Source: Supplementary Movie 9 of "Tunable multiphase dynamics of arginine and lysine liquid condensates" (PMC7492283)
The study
The authors mix positively charged homopolymers, poly-L-lysine (polyK) or poly-L-arginine (polyR), with uridine nucleotides or poly-uridine RNA to form liquid droplets in vitro. They measure the droplets' material properties and test what happens when the two polymers share the same nucleotide partner. There are no cells.

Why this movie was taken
It belongs to a series in which polyR50 (about 1% labelled with Dylight594, shown in false-colour purple) is added to pre-formed polyK-UTP droplets at different UTP concentrations. Here UTP is 15 mM, the highest in the series; 1.5 mM would charge-match the usual 6 mM (monomer) polyK. PolyK is 10% FITC-labelled (green). Droplets settled for 2 h before an equal amount of polyR was added. Spinning disk confocal, single panel, about 1 s between frames; the printed clock runs from 0 to 308 s. Time 0 is the first frame with signal in the red (polyR) channel. Scale bar 20 µm. The first and last frames show only green; whether purple is displayed in between is uncertain.

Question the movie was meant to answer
With this much UTP, what, if anything, happens to the polyK droplets and their surroundings after polyR is added?

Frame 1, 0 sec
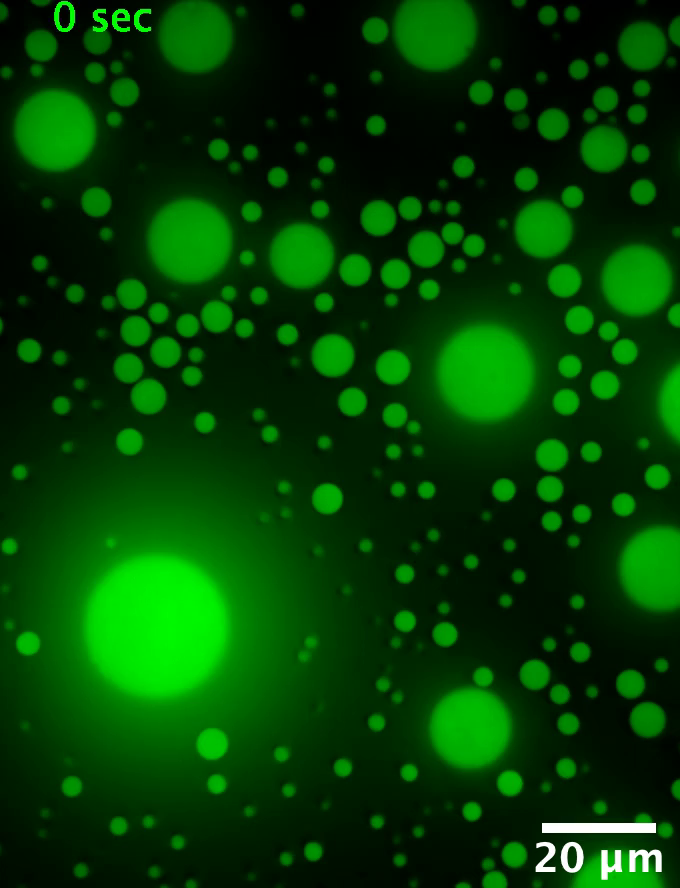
The system is a cell-free complex coacervate: positively charged poly-L-lysine and negatively charged UTP attract each other and separate into a dense liquid, leaving a dilute solution around it. FITC reports only the polyK; UTP is unlabelled. At 15 mM, UTP is about tenfold above charge balance, so much of it is probably free in solution or decorating polyK in excess.

The experiment asks what an arriving polyR does with this surplus. Arginine's guanidinium group generally binds phosphates and nucleobases more strongly than lysine's amine does, so when UTP is scarce, polyR could strip it from polyK and dissolve the droplets. Here polyR might instead condense with free UTP outside the droplets, enter them, or both, leaving polyK enough partner to stay condensed.

At time 0 the polyK droplets are intact. Their smooth, circular outlines fit liquids rounded by surface tension, and their sizes, from about a micrometre to 25 µm, fit earlier coalescence during settling. The dark solution away from large droplets shows that polyK is concentrated in the dense phase. The halo around the largest is probably out-of-focus light from a tall droplet, not escaping polyK. No polyR signal or separate polyR phase is visible yet, although its detection defines this moment.

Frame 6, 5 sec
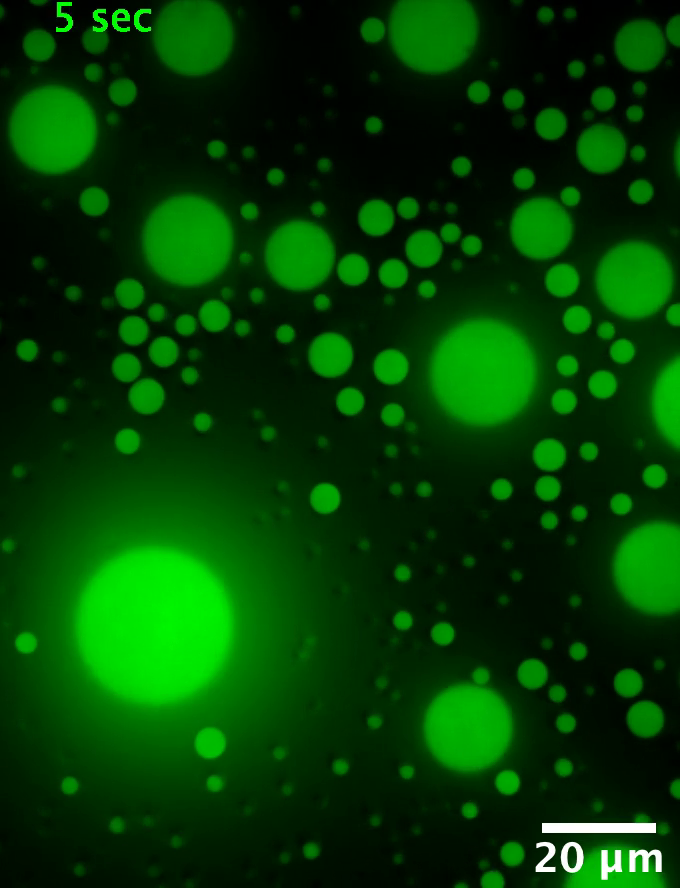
The polyK-UTP droplets stay condensed through these first seconds, with no sign that polyR is stripping away their UTP. The largest droplet's cross-section widens from about 25 to 27 µm and other big ones widen by similar fractions, while the smallest droplets dim and nearly vanish where they sit.

This could look like ripening, with polyK leaving small droplets to feed large ones, but such a transfer is unlikely to add roughly a quarter to the largest droplet's volume in seconds, and no mergers supply the material. More likely, the focal plane has risen relative to the settled droplets, perhaps as the added polyR solution disturbed the sample: it passes above the small droplets and closer to the widest part of the tall ones. Swelling by uptake of polyR or water cannot be ruled out, but would not explain the fading of the small droplets.

No polyR signal, rim or new phase is visible yet, so the fate of the surplus UTP remains open.

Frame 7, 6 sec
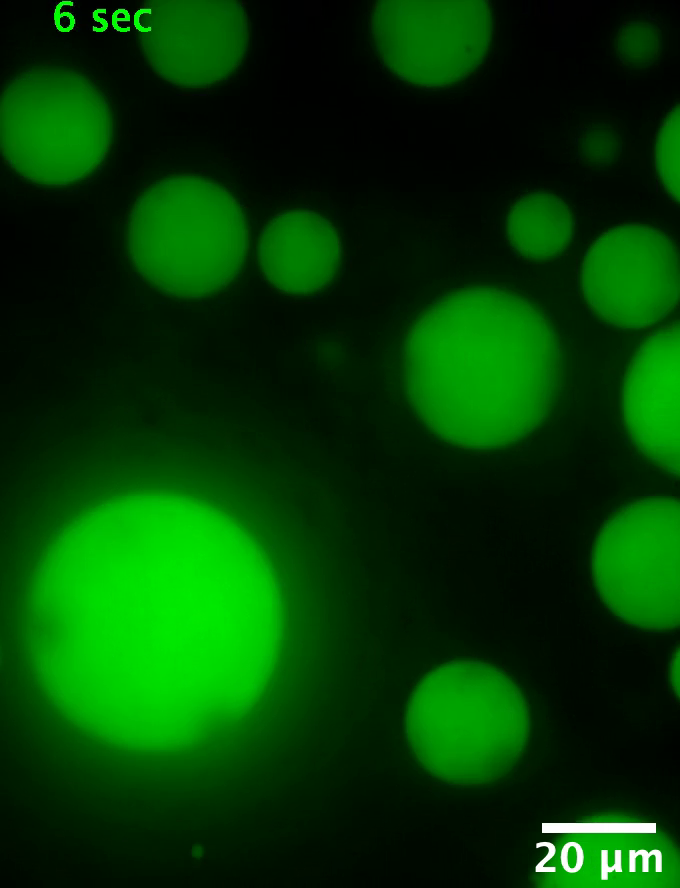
The polyK-UTP droplets remain condensed, and the sudden apparent growth shows their three-dimensional shape rather than a response to polyR. The largest droplet's cross-section jumps from about 27 to 44 µm in one second, with no fusion to supply the material, while most droplets under about 8 µm disappear and two slightly larger ones fade to blurs. All the survivors keep their positions. A large upward shift of focus explains this far better than swelling or ripening.

The dense liquid therefore beads up on the surface, with a footprint narrower than its body, probably because it wets the coating poorly. Two shaded notches in the largest droplet's edge lie where small droplets sat beside its narrower base, so those droplets are probably tucked beneath its overhang, unmerged, and distorting the light.

The 25 µm maximum given at time 0 was thus a cut near the base, not a true diameter. No polyR signal or separate phase is visible yet.

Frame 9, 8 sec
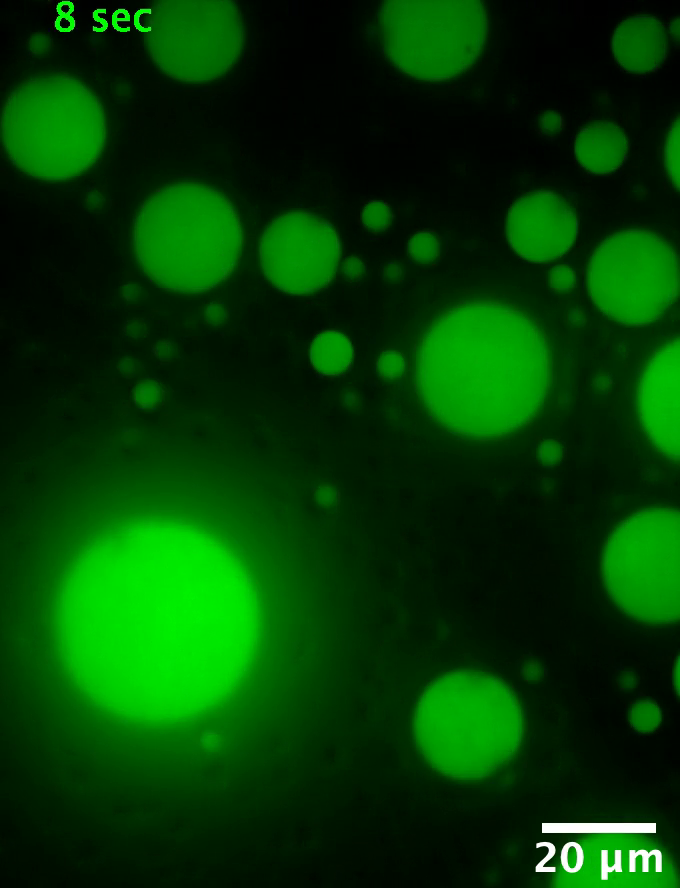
The polyK-UTP droplets have neither ripened nor dissolved. Many of the small ones are back as compact droplets within about a second, including the one beside the 14 to 15 µm droplet near mid-field that had been only a blur, too fast and too widespread for regrowth. Meanwhile the largest droplet's cross-section shrinks from about 44 to 35 µm with no burst of released polyK. The focal plane has evidently dropped, which strengthens the earlier optical reading.

The size dependence fits nearly spherical, surface-resting droplets: the big ones narrow as the plane nears their base, a 12 µm one widens slightly as the plane nears its equator, and the 14 to 15 µm one barely changes, probably cut just above and then just below its middle.

A small droplet now lies where the largest droplet's lower notch was, supporting an unmerged neighbour under the overhang; the left notch has no such match. PolyR remains unseen.

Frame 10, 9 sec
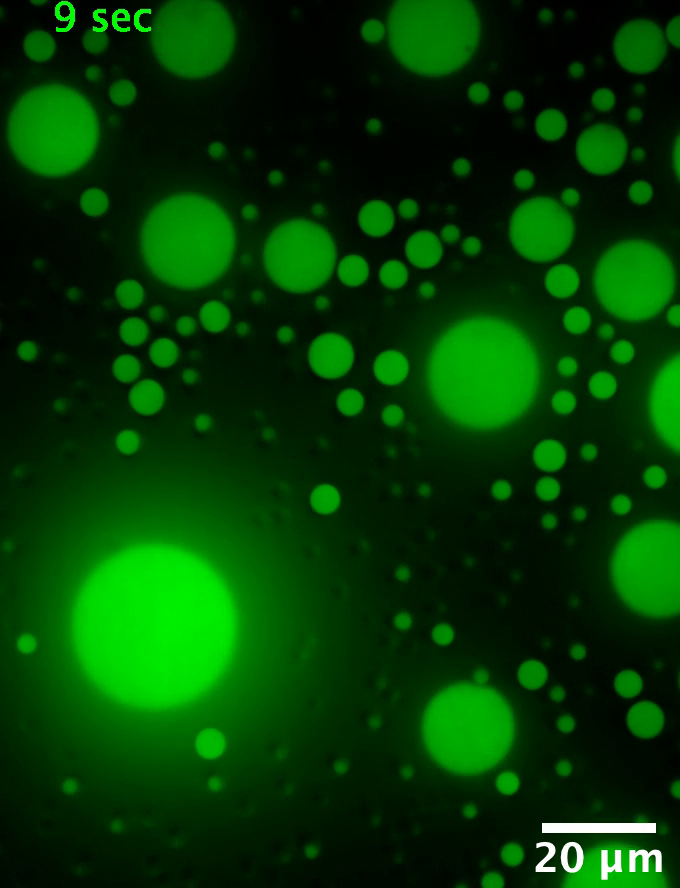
The polyK-UTP droplets are still an intact population, and the dozens of small ones now in view were almost certainly there already, resting on the surface. Fresh condensation is unlikely: blurs seen a second ago sharpen in place, and droplets down to 1–2 µm appear across the whole field at once. The largest droplet's cross-section narrows from about 35 to 29 µm, as expected if the focal plane drops further.

The size dependence supports this. Droplets of 12–23 µm narrow, one near 9 µm hardly changes, and those under about 8 µm widen. For near-spheres on a surface, that puts the plane roughly 4–5 µm above it.

A small droplet has appeared left of the largest one, near its former widest edge, probably supplying the match I said the left notch lacked. Close neighbours remain separate, and polyR remains unseen, so there is still no evidence that it takes UTP from polyK.

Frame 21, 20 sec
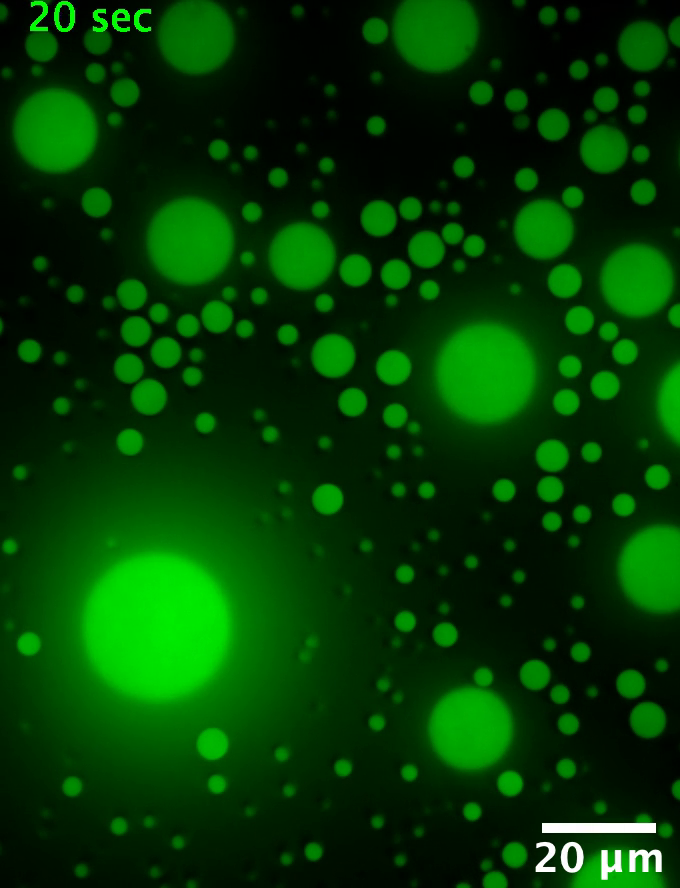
The polyK-UTP droplets hold steady, giving the first useful view of their stability after polyR addition. The largest cross-section narrows from about 29 to 26 µm by 11 s while still fainter, smaller droplets sharpen, which fits a final focal drop of roughly 1 µm. From 11 to 20 s, sizes and FITC brightness barely change, so there is no visible net loss of polyK or ripening on this timescale.

Even droplets of 1–2 µm keep their places for those nine seconds, when free ones in a watery solution should wander by about their own width. They are probably stuck to the surface, perhaps through a small contact patch, which would help explain why close neighbours have not met and fused; their separation therefore does not show that the liquid resists fusion.

No polyR phase is visible. With surplus UTP, polyR need not strip polyK of its partner, but polyR entering undetected remains possible.

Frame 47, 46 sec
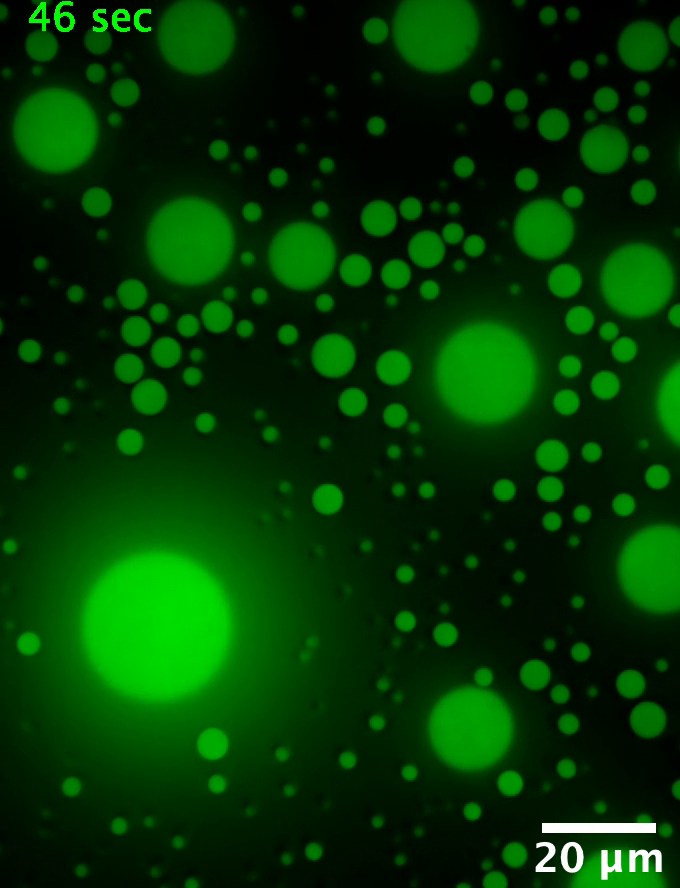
The polyK-UTP droplets remain a stable population, and a first merger shows that the dense phase is still liquid. Beside a settled droplet cut by the lower edge of the field, a small mobile droplet appears at about 25 s, touches it by 32 s and is gone a second later. The settled droplet is then wider and about 1.6 times as bright, and stays so, as expected if it absorbed the newcomer and now stands taller into the focal plane.

Elsewhere the droplets keep their circular outlines and neighbours, and even the faint 1–2 µm ones persist. If polyR were taking UTP that polyK needs, these small droplets, with the most surface per volume, should shrink first; their survival fits a UTP surplus large enough for both polymers, though polyR may simply not have arrived here in quantity. FITC dims slightly inside the large droplets while the solution gets no brighter, which fits photobleaching better than polyK escape.

The surface attachment I proposed is not universal. Between 37 and 38 s three small droplets hop together, so a brief nudge or flow probably shook them; one, roughly 3 µm wide below and to the right of the largest droplet, then keeps wandering over 1–2 µm, as if its hold had given way.

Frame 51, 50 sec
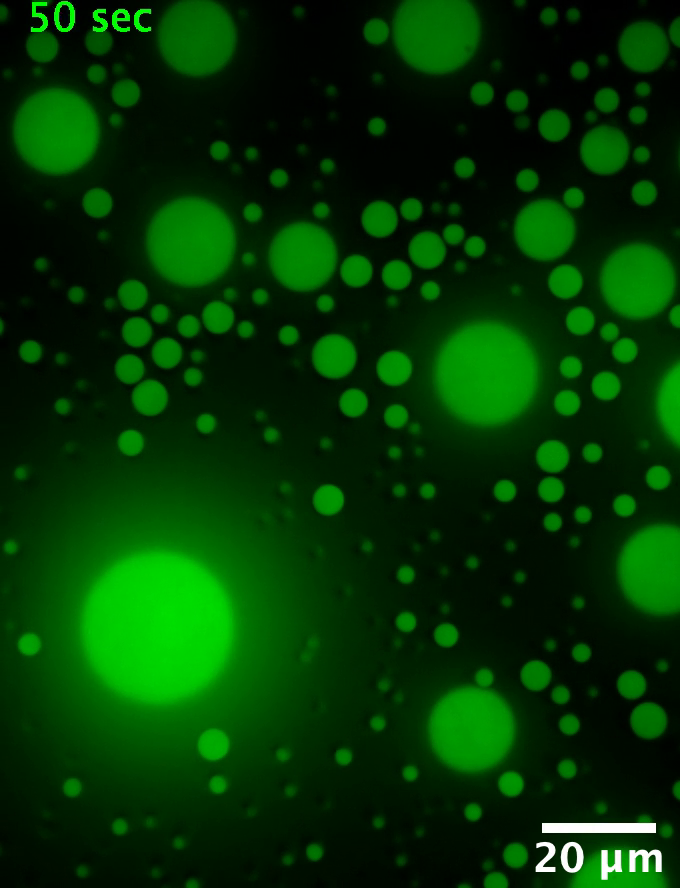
The polyK-UTP droplets remain condensed and separate, with no fusion, dissolution or visible polyR phase over these four seconds. The larger cross-sections widen by roughly 2–4%, while the faintest 1–2 µm droplets dim a little in place and mid-sized ones barely change. Uptake of polyR or water should probably swell droplets of every size, so this pattern fits the focal plane rising a few tenths of a micrometre along their curved flanks better than real growth.

A roughly 3 µm droplet below and to the right of the largest one creeps about 1 µm while its neighbours hold still, further evidence that some small droplets are only loosely held by the surface.

A tiny dark speck near the edge of one large droplet at the top of the field could be shading from a small droplet under its overhang or, less likely, an early vacuole. It is too small to take as a response to polyR.

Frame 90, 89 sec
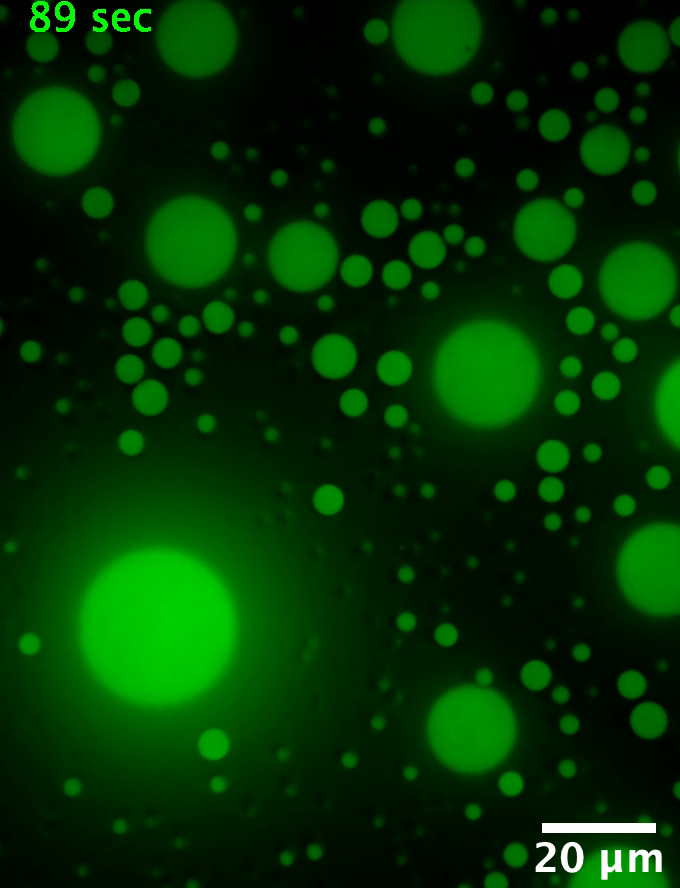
A merger is the main event of this otherwise quiet interval, so the polyK-UTP phase is still liquid more than a minute after polyR was detected. A bright mobile droplet about 2 µm wide appears below the largest droplet at 65–66 s, drifts toward a faint settled droplet while dimming out of focus, and disappears between 78 and 79 s. In that same second the settled droplet doubles in FITC brightness, widens from about 2.0 to 2.4 µm and is already round. Fusion and rounding within a second mean that surface tension easily overcomes viscosity at this size, and the even product suggests that the newcomer was the same kind of phase. A smaller visitor wanders through a clear area between the upper large droplets from about 72 s without touching anything.

The settled droplets neither dissolve nor develop a second phase, which still favours a UTP surplus in which polyR need not rob polyK. The large cross-sections creep wider by about 3% while FITC inside them dims by 7–9%. Swelling could do both, but the faintest droplets fade in place, so photobleaching plus a slow rise of the focal plane fits better.

The dark speck in the large droplet at the top neither grows nor moves noticeably, which weakens the case for an early vacuole.

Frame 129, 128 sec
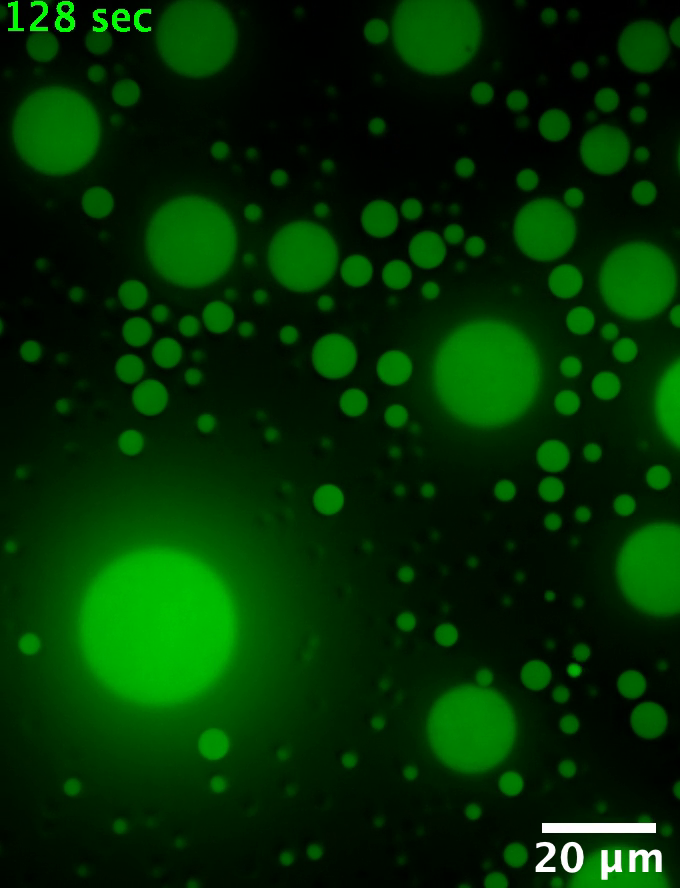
The settled polyK-UTP droplets stay intact while small FITC-bearing droplets continue to wander through the fluid around them. The visitor already roaming between the upper large droplets drifts downward and fades from focus by about 100 s, with no change in its neighbours. Another, about 1 µm wide, first shows near the right edge at 98 s and goes in and out of view over a few micrometres until about 122 s, a spread expected of free Brownian motion in watery solution. A third flickers in and out toward the lower right from 103 s, and a fourth appears there at 122 s; by 128 s it is over 2 µm wide in focus and outshines its settled neighbours.

Focus drift is unlikely to explain them because the other droplets keep their size and sharpness. FITC shows that the visitors contain polyK. They are probably stragglers bobbing near the settled layer, brighter partly because they have bleached less outside the illuminated area. Alternatively, polyR and surplus UTP may be condensing overhead and recruiting polyK, but the earlier visitor that merged evenly with a polyK droplet speaks for ordinary polyK-UTP liquid.

No fusion or dissolution is visible in this interval, and the visitors remain few.

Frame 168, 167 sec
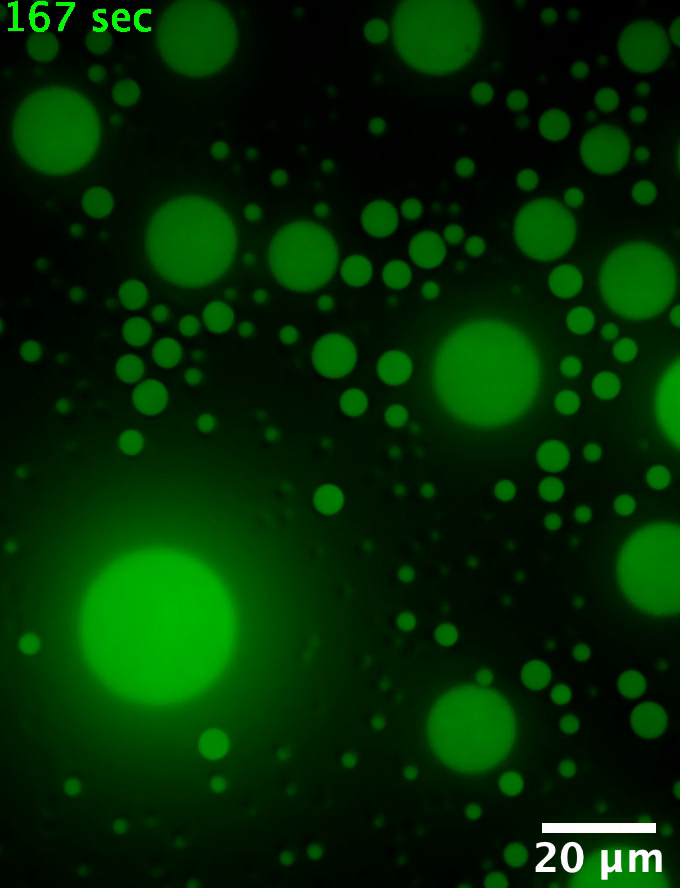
The polyK-UTP droplets remain liquid, and this interval shows a fusion almost as it happens. The bright newcomer toward the lower right hovers near a 2.8 µm settled droplet, dims out of focus from about 135 s, returns beside it at 140 s and is gone at 141 s. Within that second the settled droplet widens to 3.5 µm and brightens by about 30%; it is already round, looks slightly brighter on the newcomer's side, and is even a second later. The liquid therefore rounds up and mixes over micrometres within a second or two. Lysine-rich RNA coacervates are similarly mobile in other work, with FRAP half-times near 0.6 s [PMC6606616]. Fusion supports the idea that settled neighbours stay apart because they are held in place, not because they cannot merge.

Two other newcomers end differently: after bobbing for 15–30 s, one to the right of the largest droplet and one near the left edge stop at about 157 and 167 s, leaving faint spots that no longer wander. They have probably settled and stuck to the surface, below the focal plane, which shows how the anchored population could have formed.

The large droplets keep their size, and polyR remains unseen.

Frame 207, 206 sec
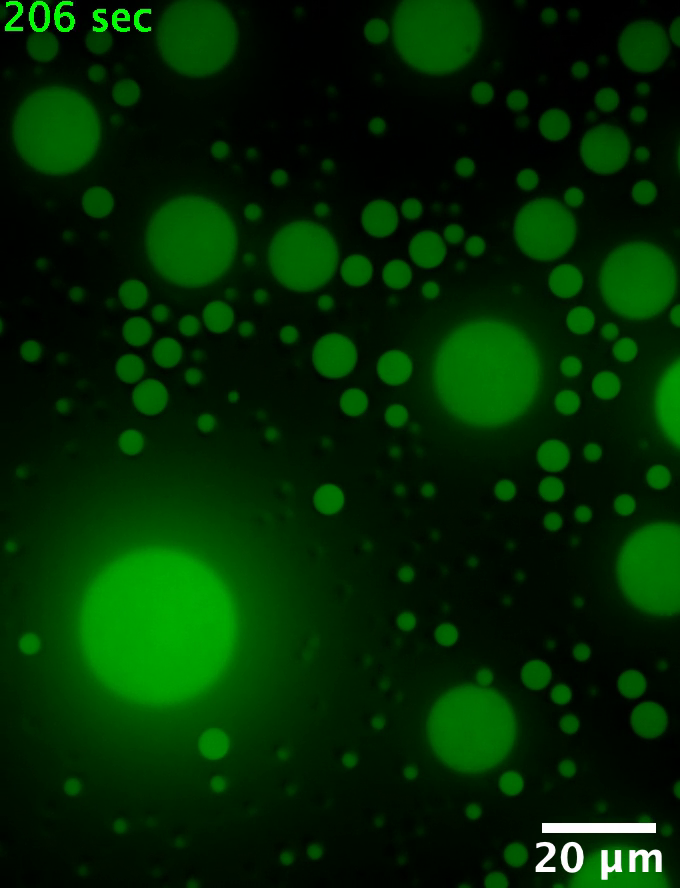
The settled polyK-UTP droplets are now close to a standstill, while a sparse population of small mobile droplets keeps passing through the fluid around them. Nearly every settled droplet keeps its size, place and neighbours, and FITC inside the large ones fades only slightly, in line with continued bleaching. More than three minutes of exposure has therefore brought no visible sign that polyR takes UTP that polyK needs.

A droplet about 1.5 µm wide appears right of centre at about 168 s and travels some 6 µm by 180 s, in steps that fit Brownian motion with perhaps some weak flow. At 187 s it suddenly dims, and a faint spot then stays in that place to the end of the interval. Its neighbours neither widen nor brighten, so it has probably sunk and stuck to the surface, below the focal plane, rather than fused. Two other visitors, one below centre and one toward the lower right, fade by about 195 s without leaving a visible trace, so they probably moved out of focus. Another newcomer lies above the largest droplet at 206 s.

These visitors remain few and no fusion is visible here. They do not visibly build up in the fluid, which gives little support for abundant new condensation.

